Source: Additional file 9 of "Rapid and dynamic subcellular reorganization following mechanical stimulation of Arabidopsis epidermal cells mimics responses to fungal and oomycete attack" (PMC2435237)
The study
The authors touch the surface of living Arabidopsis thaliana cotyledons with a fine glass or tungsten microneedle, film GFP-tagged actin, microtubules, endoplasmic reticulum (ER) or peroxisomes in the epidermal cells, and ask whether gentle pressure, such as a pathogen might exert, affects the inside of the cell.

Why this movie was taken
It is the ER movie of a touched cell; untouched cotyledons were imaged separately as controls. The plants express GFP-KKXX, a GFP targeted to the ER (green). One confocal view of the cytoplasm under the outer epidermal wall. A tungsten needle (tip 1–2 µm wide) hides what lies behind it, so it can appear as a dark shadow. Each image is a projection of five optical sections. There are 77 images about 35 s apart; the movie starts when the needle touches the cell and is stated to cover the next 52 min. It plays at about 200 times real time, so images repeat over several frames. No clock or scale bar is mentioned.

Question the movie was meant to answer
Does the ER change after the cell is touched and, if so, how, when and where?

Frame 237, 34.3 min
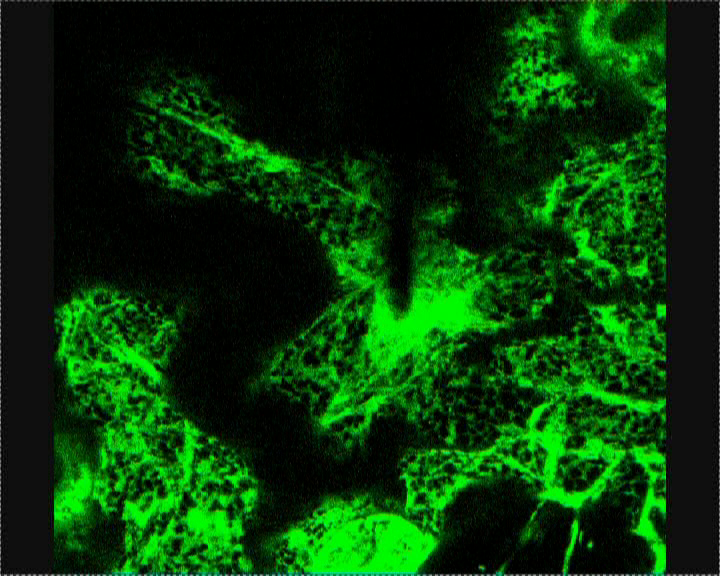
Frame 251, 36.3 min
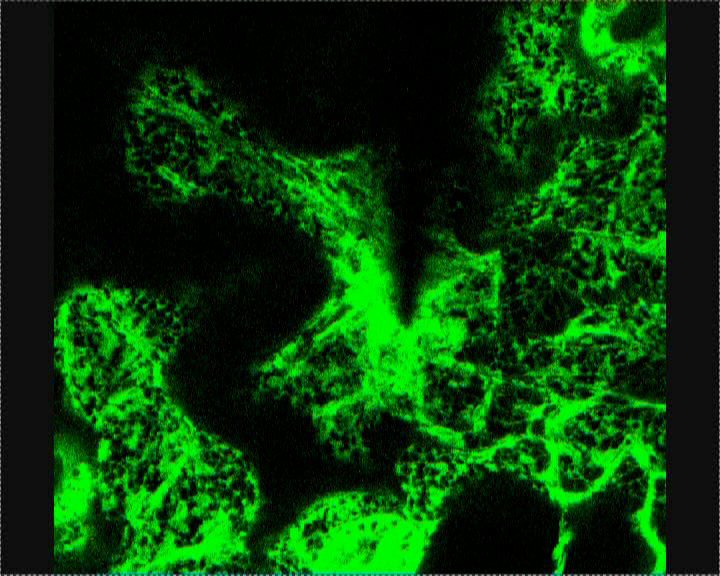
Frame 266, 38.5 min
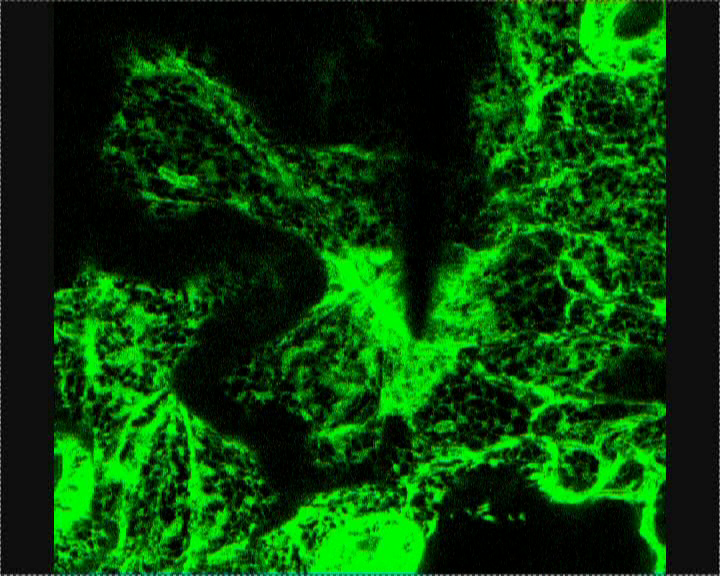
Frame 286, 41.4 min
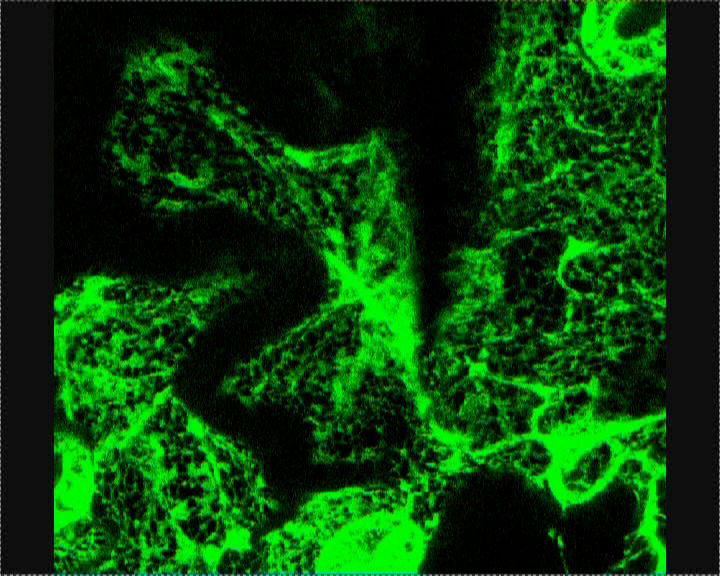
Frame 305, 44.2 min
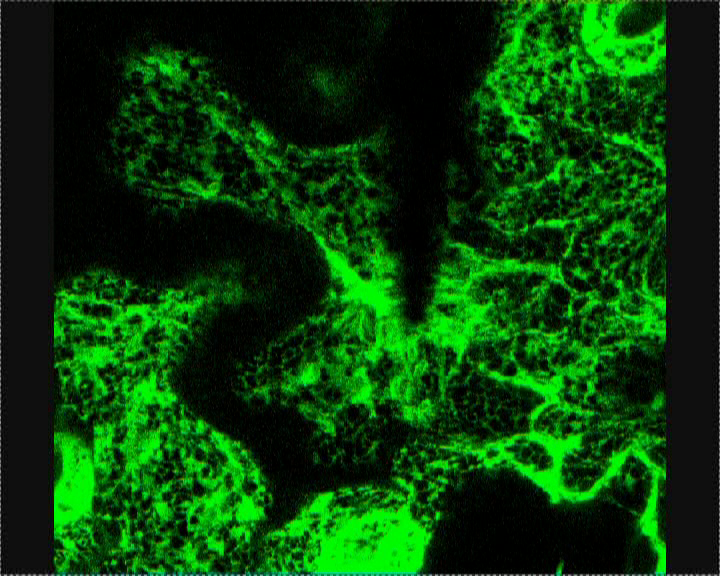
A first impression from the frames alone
The ER focus lags behind the sliding needle, as if it belongs to the original contact site. Seen: between 38.5 and 41.5 min the densest ER stays beside the shaft toward the far lobe while the tip lies nearer the lower lobe, with only a narrowing cable past it. When the needle moves back by 44.2 min, dense ER is on both flanks again. Inference: a focus made simply by cortex pressed into the optical sections should move with the tip at once, so the lag argues for something built at the first site that holds ER. Waning capture and unmasking by the moving shadow are alternatives. This is an unplanned test within the movie of whether the response follows the stimulus or a remembered site.

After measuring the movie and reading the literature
ER patch follows sliding needle only partly
In one touched cell, the bright patch of endoplasmic reticulum followed the sliding needle only partly in both longer slides, but the second slide coincided with a change of view and a fading patch, so the movie cannot show whether the cell remembers the first touched spot.

Limits first. The decisive tests cannot be run here: a sideways step in another direction, z-stacks to separate sliding from tilt, actin labelled with ER, and a second touched-cell ER movie. The time-lag test that could be run came out against a robust lag.

What is seen, in one cell: the needle makes two sustained slides, both to the lower right, at 28.8-32.3 min and from 37.2 min onward. In 2 of 2, the ER patch becomes heavier on the far-lobe side. In the slide the first reader noticed, the left and right flanks read 220 and 121 at 39.7-42.5 min, with the tip 50 px from its earlier mean position. The offset survives a common shadow mask. So the observation is real in the pixels, apart from its claim of prompt restoration: the right flank recovers while the tip is only part-way back, and the front recovers only partly.

The earlier slide matters most, because the view is steadier there. Before 38.2 min the ER ahead of the tip dims with displacement and the left/right ratio rises (circular-shift p 0.02 each), and the front recovers on return. This goes against waning as the only cause. Normalising to background weakens the first result to p 0.13.

It still does not show a remembered site. The spot ahead of the final tip position was bright before the tip reached it, then fluctuated between 69 and 171. That is not late arrival. The early site held near 210 for about 4 min, then dimmed while the needle was coming back. The dense core sits to one side, against a wall indentation, and later becomes a cable. Because both slides go the same way, a patch held by the neck's geometry predicts the same pattern as memory.

Two late confounds add to this. At 38.6 min the visible footprint of surrounding tissue jumps and registration worsens, so focus, height or tilt changed. From about 40 min the patch also fades: at about 30 px displacement the front is 191-200 before, 132 after. The paper shows a tubulin cloud diminished at about 1 h.

I favour partial following biased to the neck side, then waning plus a change of view (about 60%). Cause and mechanism are untested. What is left as new is small: a measured qualification, in one cell, of the paper's 'data not shown' statement that the ER aggregation moves to remain beneath the needle.

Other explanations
1. Structure retained at the earlier contact site (site memory), about 18%. For: early site stays near 210 for about 4 min with the tip 50 px away on average; partial following in 2 of 2 slides. Against: that site dims as the tip returns; the core is to one side of it; no robust time lag. Both slides go the same way, so memory and neck geometry cannot be separated.
2. Height, tilt or focus change as the main cause, about 17%. For: at 38.6 min visible footprint jumps from 0.39 to 0.66 (upper right) and 0.62 to 0.73 (left), and registration scores fall from 0.78-0.88 to 0.57-0.76 and mostly stay lower. Against: the first slide shows partial following without a lasting jump (footprint also varied briefly, e.g. 0.56 at 26.7 min); front was still 190 and 179 at 38.6-39.4 min. Lower contact force cannot be excluded.
3. Moving shadow alone, about 3%. Against: the offset survives the common mask, and the front disc lies outside the wedge.
4. Disc placement (not given a share): left, right and front discs move with the tip, so a nearly fixed patch would itself give the pattern. That is partial following, not evidence for memory.
5. Contact along the shaft, not only at the tip: not testable; may combine with others.
6. Passive indentation of the cortex into the slice: not testable without z data.

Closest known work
PMC2435237 (source, opened in passages): nearest. Same: same movie; states ER follows the moved needle, without data. Differs: does not describe incomplete following or the late fading of the ER patch. Its file 6 tubulin cloud moves with the needle and re-forms in the next cell.
PMC5216105 (review, opened passages): cites the source as ER swirling around and concentrating on the pressure point; the passages returned do not discuss a moved needle.
PMC5853952 (opened passages): ER remains attached at the membrane-wall interface in plasmolysis. Same: ER anchoring in general. Differs: no local touch.
PMC5100027 (search abstract only): SYT1/VAP27-1 contact sites stabilise cortical ER; not a touch experiment.
Left as new: measured incomplete following in 2 slides in one cell. Eight searches listed no paper whose title or opening concerns ER behind a moved needle.

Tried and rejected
My first reading, waning as the main cause with good following in the earlier slide, was narrowed: a check shows the front dims and the patch becomes left-heavy with displacement before 38 min too. My first wording that ER 'emptied' ahead of the tip was withdrawn because that spot fluctuates (74 then 166). A first tip tracker misfired in some images and was replaced. Own-mask centroids are biased by the shadow, hence the common mask. Lag correlation recovers planted lags of 0, 3 and 6 images in at least 98% of simulations, but only if ER moves as far as the tip, so it cannot exclude a partial lag. Tracking in S5/S6 failed twice; no numbers used.

